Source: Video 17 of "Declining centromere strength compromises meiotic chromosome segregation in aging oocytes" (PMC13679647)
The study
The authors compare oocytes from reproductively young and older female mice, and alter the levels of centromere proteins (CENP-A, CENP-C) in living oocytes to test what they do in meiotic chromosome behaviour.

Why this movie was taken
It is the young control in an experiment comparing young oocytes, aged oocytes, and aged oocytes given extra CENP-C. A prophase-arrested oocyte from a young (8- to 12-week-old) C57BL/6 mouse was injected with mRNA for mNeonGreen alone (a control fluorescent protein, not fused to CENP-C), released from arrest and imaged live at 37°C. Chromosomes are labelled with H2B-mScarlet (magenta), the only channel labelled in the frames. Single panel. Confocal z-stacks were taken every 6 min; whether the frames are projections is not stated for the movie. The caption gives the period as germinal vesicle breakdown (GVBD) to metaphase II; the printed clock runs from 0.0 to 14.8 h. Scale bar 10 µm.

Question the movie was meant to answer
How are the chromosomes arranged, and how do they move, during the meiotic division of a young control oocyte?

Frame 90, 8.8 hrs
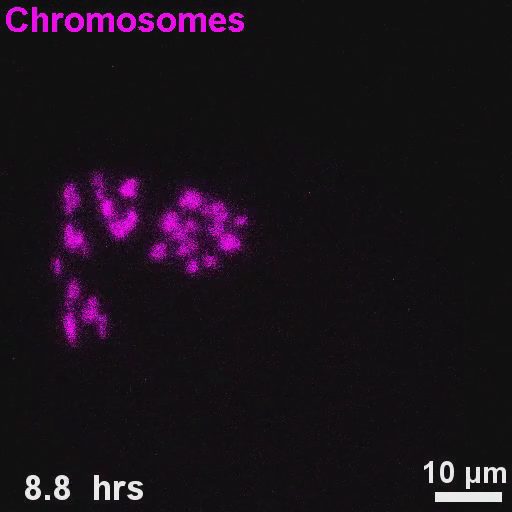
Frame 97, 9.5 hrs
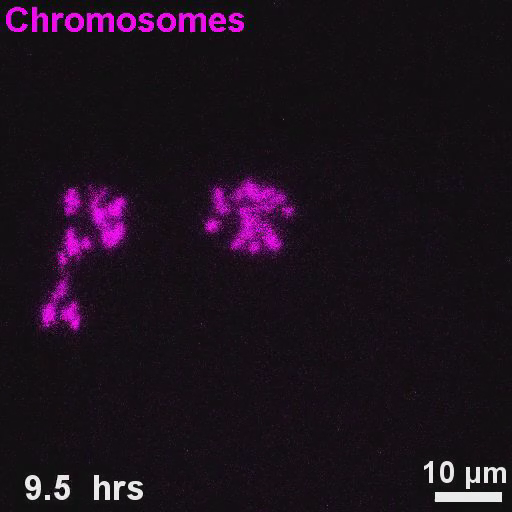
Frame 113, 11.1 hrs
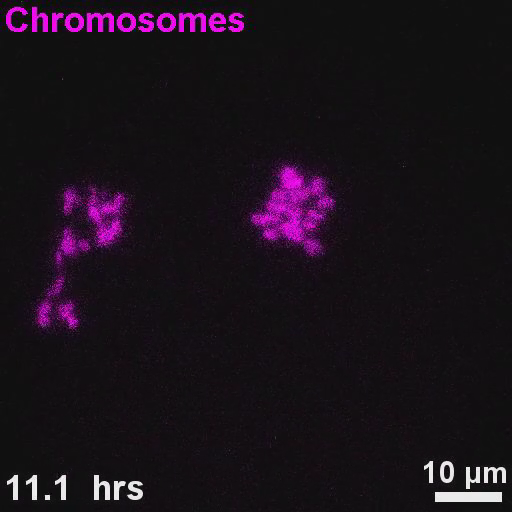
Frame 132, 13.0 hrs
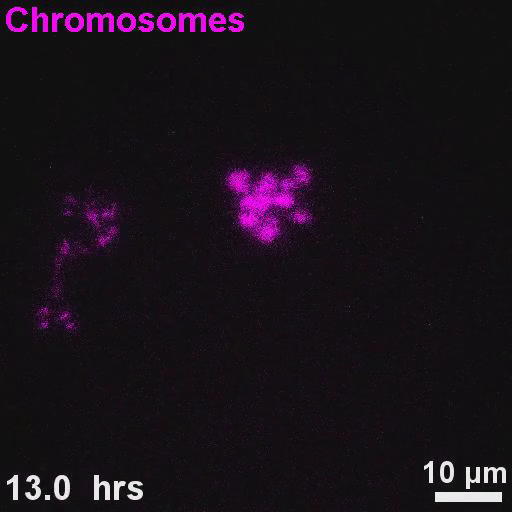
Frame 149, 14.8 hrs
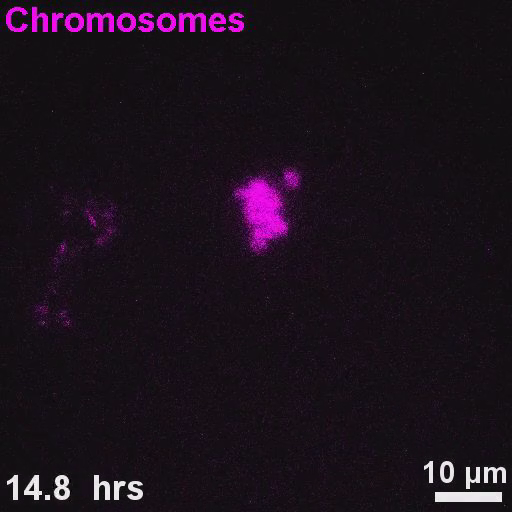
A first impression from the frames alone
H2B-mScarlet is lost from all polar-body chromatin together, starting about 4 h after anaphase, while the egg's set stays bright. Seen: the set is steady until about 10 h, clearly dimmer by 11.3-11.7 h and nearly gone by 14.8 h, in all pieces over more than 20 µm, while the egg's set stays bright or brightens. Equal imaging exposure argues against simple bleaching, although the egg could replace bleached histone from its mRNA and the tiny polar body might not. Inference: a delayed, cell-wide switch such as loss of membrane integrity, histone loss, acidification or chromatin degradation.

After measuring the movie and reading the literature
Discarded polar-body chromatin fades hours after division
In one young mouse egg, the chromosomes discarded into what is probably the polar body kept a steady glow for several hours and then lost about nine tenths of it while the egg's own stayed bright, which may be the ordinary breakdown of a first polar body, although no marker of death was imaged.

A mouse oocyte halves its chromosomes by discarding one set into a small polar body. What would decide this finding is not in the movies: no DNA dye, membrane or viability marker, mNeonGreen image or change of light dose. The cause is therefore untested, and the near-total fade is seen in 1 of 6 oocytes.

In this oocyte the sets part at about 6.5 h. By 8.7 h the discarded set lies in pieces over more than 20 um; after an abrupt rearrangement between frames 96 and 97 it stops moving, while the egg's chromosomes build a metaphase plate. That it lies in a polar body is inferred from position and behaviour.

The fading is real. Signal is steady to about 10.3 h, then falls with a half-life of about 1.3 h to about 11%. A plateau followed by an exponential, onset 10.45 h, fits far better than decay throughout. All five pieces measured begin within half an hour of each other, at different rates. The egg set holds until 13.3 h, then reads 10-15% lower.

Background is stable. Stacks span 70 um and the pieces do not blur, so loss of focus is unlikely, though axial drift cannot be tested. Simple bleaching would not wait for hours. The pieces also seem to narrow, which a simulated uniform fade does not reproduce; but a brightness ceiling applied to the late pattern does reproduce the early width, so this evidence is weakened. Bleaching hidden by fresh histone until supply stopped remains a serious rival (about 0.25).

The other movies count against a general rule. Two of five show a partial delayed fade, Video 18 to 61% and Video 7 to 69%, both poorly framed. Two of five show none, Videos 3 and 11; for Video 3 a fixed mask did fall, which I attribute to movement. Video 19 could not be measured.

The best explanation is degeneration of this first polar body (about 0.6). Whether histone release, proteolysis, DNA breakdown or acid quenching does it is unknown, and no event marks the onset.

The source text read does not discuss polar-body fate, and its measurements from this experiment end before the fade. No figure could be seen; Table S1 holds primers. The nearest paper opened, PMC9337984, states that mouse first polar bodies degenerate soon after extrusion. What is left is one fading curve of a known event.

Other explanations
1) Bleaching made visible when supply of new H2B to the polar body ends, no death needed: about 0.25. For: predicts plateau then exponential; the egg has a diffuse labelled pool and could resupply; Videos 18 and 7 show a similar lag. Against: needs about 5% replacement per frame before onset; 5 of 5 others lose far less or are not measurable; pure bleaching should not narrow the pieces (caveat above). Light dose and expression per movie are unknown, so other movies bound bleaching only loosely. 2) Bleaching of a fixed pool: about 0.03. Against: steady for about 1 h at the same 6-min interval, then 5% per frame. 3) Leaving stack or focus: about 0.06. Against: 70-um stacks, no lateral drift, pieces do not blur, and pieces >20 um apart fade alike. Axial drift cannot be tested in a flat movie. 4) Display scaling or splicing: about 0.03. Against: background 18-22 and egg set stable. Remainder: other causes.

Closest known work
Nearest opened: PMC9337984 (passages), which states that mouse PB1 degenerates soon after extrusion whereas PB2 may survive 3 days, and that proteins may be made in PB2. Same: PB1 degeneration is ordinary. Left as new: only an H2B fading curve in one oocyte (lag about 4 h, half-life about 1.3 h). PMC3179692 (passages): polar bodies destined for degeneration/designed for apoptosis; no kinetics in the passages. PMC10654508 (passages): midbody cap; nothing on polar-body death in those passages. PMC5440048 and PMC8194155: listed only, not opened; H2B FRAP in mouse embryos, relevant to resupply. All 10 searches were used; older PB1 literature outside open PMC was not reachable.

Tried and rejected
Plain exponential and logistic fits. Halo as a test of a soluble pool or rupture: falls 2.6 to 0 in step with chromatin, uninformative. Video 3 fixed-mask fall to 0.11, rejected because crop total is flat. Video 19 fall to 0.65, rejected as movement, edge and saturation. Low-signal averages: no separate polar-body cytoplasm found. Brightness dependence: late survival 0.12-0.18 in all bins, so black-level clipping of dim pieces is not the cause, although bright pixels fade more slowly at first (0.71 against 0.52-0.56 at frames 114-117), as a soft ceiling or denser cores would give. Half-radius before the frame 96-97 rearrangement was 11.3 px; a different arrangement, so not a baseline.

